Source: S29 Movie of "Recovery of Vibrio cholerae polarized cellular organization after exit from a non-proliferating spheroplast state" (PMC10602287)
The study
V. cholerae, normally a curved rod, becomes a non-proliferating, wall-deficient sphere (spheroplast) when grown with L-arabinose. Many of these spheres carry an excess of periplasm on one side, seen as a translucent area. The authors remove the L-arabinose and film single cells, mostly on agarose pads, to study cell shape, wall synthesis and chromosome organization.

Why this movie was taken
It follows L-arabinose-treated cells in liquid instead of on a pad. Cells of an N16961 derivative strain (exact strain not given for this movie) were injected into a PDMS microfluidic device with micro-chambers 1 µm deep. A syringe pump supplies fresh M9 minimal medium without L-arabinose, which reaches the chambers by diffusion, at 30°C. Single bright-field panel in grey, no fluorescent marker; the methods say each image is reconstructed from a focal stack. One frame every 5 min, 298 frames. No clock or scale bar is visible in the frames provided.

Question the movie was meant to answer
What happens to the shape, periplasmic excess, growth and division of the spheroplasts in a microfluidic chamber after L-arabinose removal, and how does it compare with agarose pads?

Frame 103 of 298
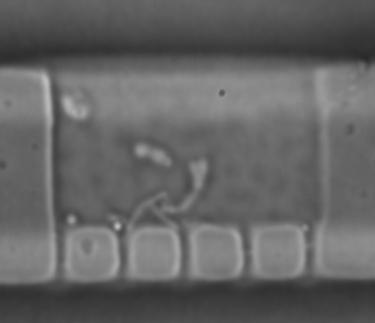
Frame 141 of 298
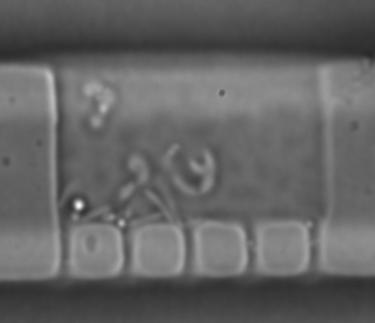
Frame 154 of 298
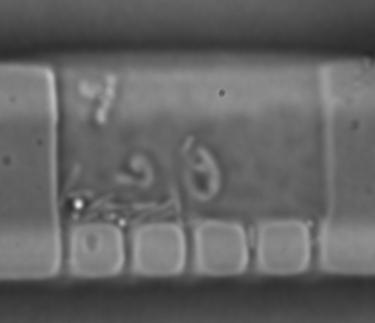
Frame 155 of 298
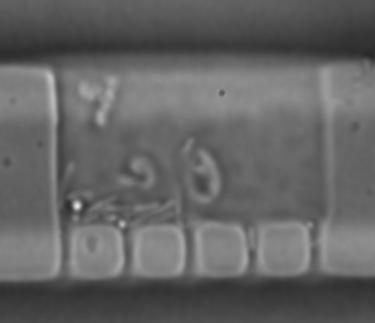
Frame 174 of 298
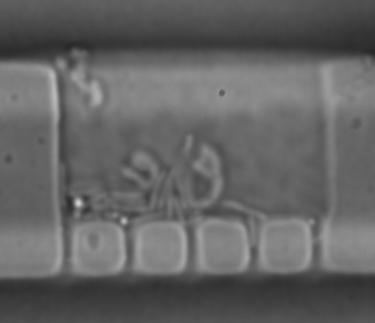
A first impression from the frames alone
The recovering cell becomes a giant filament and adds biomass more slowly than its neighbours, so it lags in growth as well as division. Seen: from about 365 min the forked cell extends one arm. By the end it spans roughly two thirds of the chamber width and carries only one probable small division product. Over the same period the rods go from two (325 min) to a crowd far too dense to count, even with washout. Inference: a cell that only failed to divide, but grew at the rods' exponential rate, should have made many more cell-lengths of filament than are seen. A several-fold gain looks closer to constant-rate extension, as if a limited wall-synthesis zone or a limited number of chromosomes sets the pace. Alternatives are undetected daughters hidden among the rods, rod immigration inflating the comparison, and loss of the curled end after about 1415 min.

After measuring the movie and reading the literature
Forked recovering cholera cell lags behind rods
In one film, one recovering Vibrio cholerae cell grew into a forked filament that gained size more slowly than two ordinary rods measured beside it, for reasons the film cannot show.

Tests missing first: nothing in these files marks wall synthesis, chromosomes or the divisome, only one of three recovering cells in the chamber was traced, and no single rod was measured after frame 178. The cause of any slow growth is therefore untested.

When L-arabinose is removed, V. cholerae spheroplasts must rebuild a rod. The central cell does so through one arm beside a forked, bulky body. The first reader thought it gained mass more slowly than its rod neighbours. For this one cell, that holds in direction.

I hand-traced it in 28 frames. It lengthened from 3.1 um (frame 66) to 18.7 um (frame 176); a line fits better than an exponential (errors 7 and 20 px), but the slope falls from 1.74 to 1.17 px per frame, so the rate is not truly constant. Two sister rods each doubled in 86 minutes. Over similar frames the forked cell took 109 or 135 minutes by length, depending on the window, and 179 by area. The early lag is therefore modest by length and clearer by area. Over frames 98-176 it needed 390 minutes, against 149 for one later rod entity that may be two cells.

Several findings narrow the claim. Traced length drops between 176 and 192; a limb seems to break into rods and some stay behind at frame 212, so daughters were probably shed, although the arm base is partly hidden then. Rods enter from the right-hand channel at 149-156, so crowd size is not a fair yardstick. Rods do not keep the 86-minute pace.

Pad movies are compatible but weak. Families in 2 of 2 failed-engulfment movies (S4, S5) doubled in 226 and 210 minutes, against 105, 98 and 148 in S1, S3 and S8. Yet S3's first half took 184 minutes, S5 sped up to 164, S5 fits an exponential better than a line, and fast S1 fits a line better. They do not show that failed engulfment causes constant-rate growth.

The paper displays this cell in S2 Fig and compares chamber cells with failed-engulfment cells; I found no growth rate in it. The nearest result I opened is E. coli, where filaments with diluted genomes drift towards linear growth. What is left is a measured lag in one cell: an instance of a known kind of filament growth, cause unknown. Tracing all spheroplasts in several chambers with wall-label pulses and origin markers, alongside matched late rods, would settle it.

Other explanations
1. Shed daughters hide exponential growth. For: limb break-up and rods left behind. Against: arm continuity looks kept at 112-144 while length rises only 109 to 151 px in 160 min, but a missed septum is possible. 25% as main cause.
2. Spare body area is converted into length. For: area Td (179) is slower than length Td (109-135). It makes the lag larger by area, but weakens any claim from the shape of the length curve. Contributory, 40%.
3. General slowing or poor feeding. For: later rod entity 149 min versus 86. Against: forked cell already slows at 98-144, when rods are few. No matched late rod. 20%.
4. Immigration inflates the crowd: seen; single-rod rates do not depend on it.
5. Damaged or dying cell. Against: it extends to frame 268 without lysis. 10%.
6. Tracing error: one reader, hidden arm base at 192, 0 repeat traces. Could account for the 192 dip and late scatter, not for the early area lag.
7. Pad contrast from overlap, window choice or strain. Not excluded; 1 cell per movie, and an alternative threshold gave 420 (S4), 321 (S5), 208 (S8) and 146 min (S1), same order but it lost dim daughters.

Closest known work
Nearest, opened in passages: PMC11666246. E. coli filaments with one chromosome drift to linear growth as the genome is diluted; FtsZ-depleted multi-chromosome filaments are the comparison. Same: sub-exponential growth of a long cell. Differs: replication was blocked there, whereas the source reports synchronous replication waves on pads. 
PMC10602287 (source, opened, read in large part): same cell and morphology, no kinetics. 
PMC6463199 (opened, passages): E. coli giant protoplasts elongate and divide; no mother-versus-rod growth comparison in the passages read. 
PMC4401780 (opened, word search without a match). PMC7991099 (abstract opening only).
Left as new: a measured growth lag of one recovering V. cholerae cell against two rods in the same chamber.

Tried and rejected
Whole-chamber ridge skeleton and texture area as rod population: included spheroplasts, walls and halo. Automatic forked-cell area: failed at 66 and 70 and merged with the background from 231; values at 112-116 (472-551 px2) were noisy. Relative-threshold pad area: lost dim daughters; replaced by an absolute threshold checked on outlines. First reader's single division product: doubtful, an arm piece was probably shed. My earlier statements that rate was similar early and late, and that the pad movies give independent support, are withdrawn as too strong. Searches for linear filament growth gave nothing closer than DNA-limited E. coli.

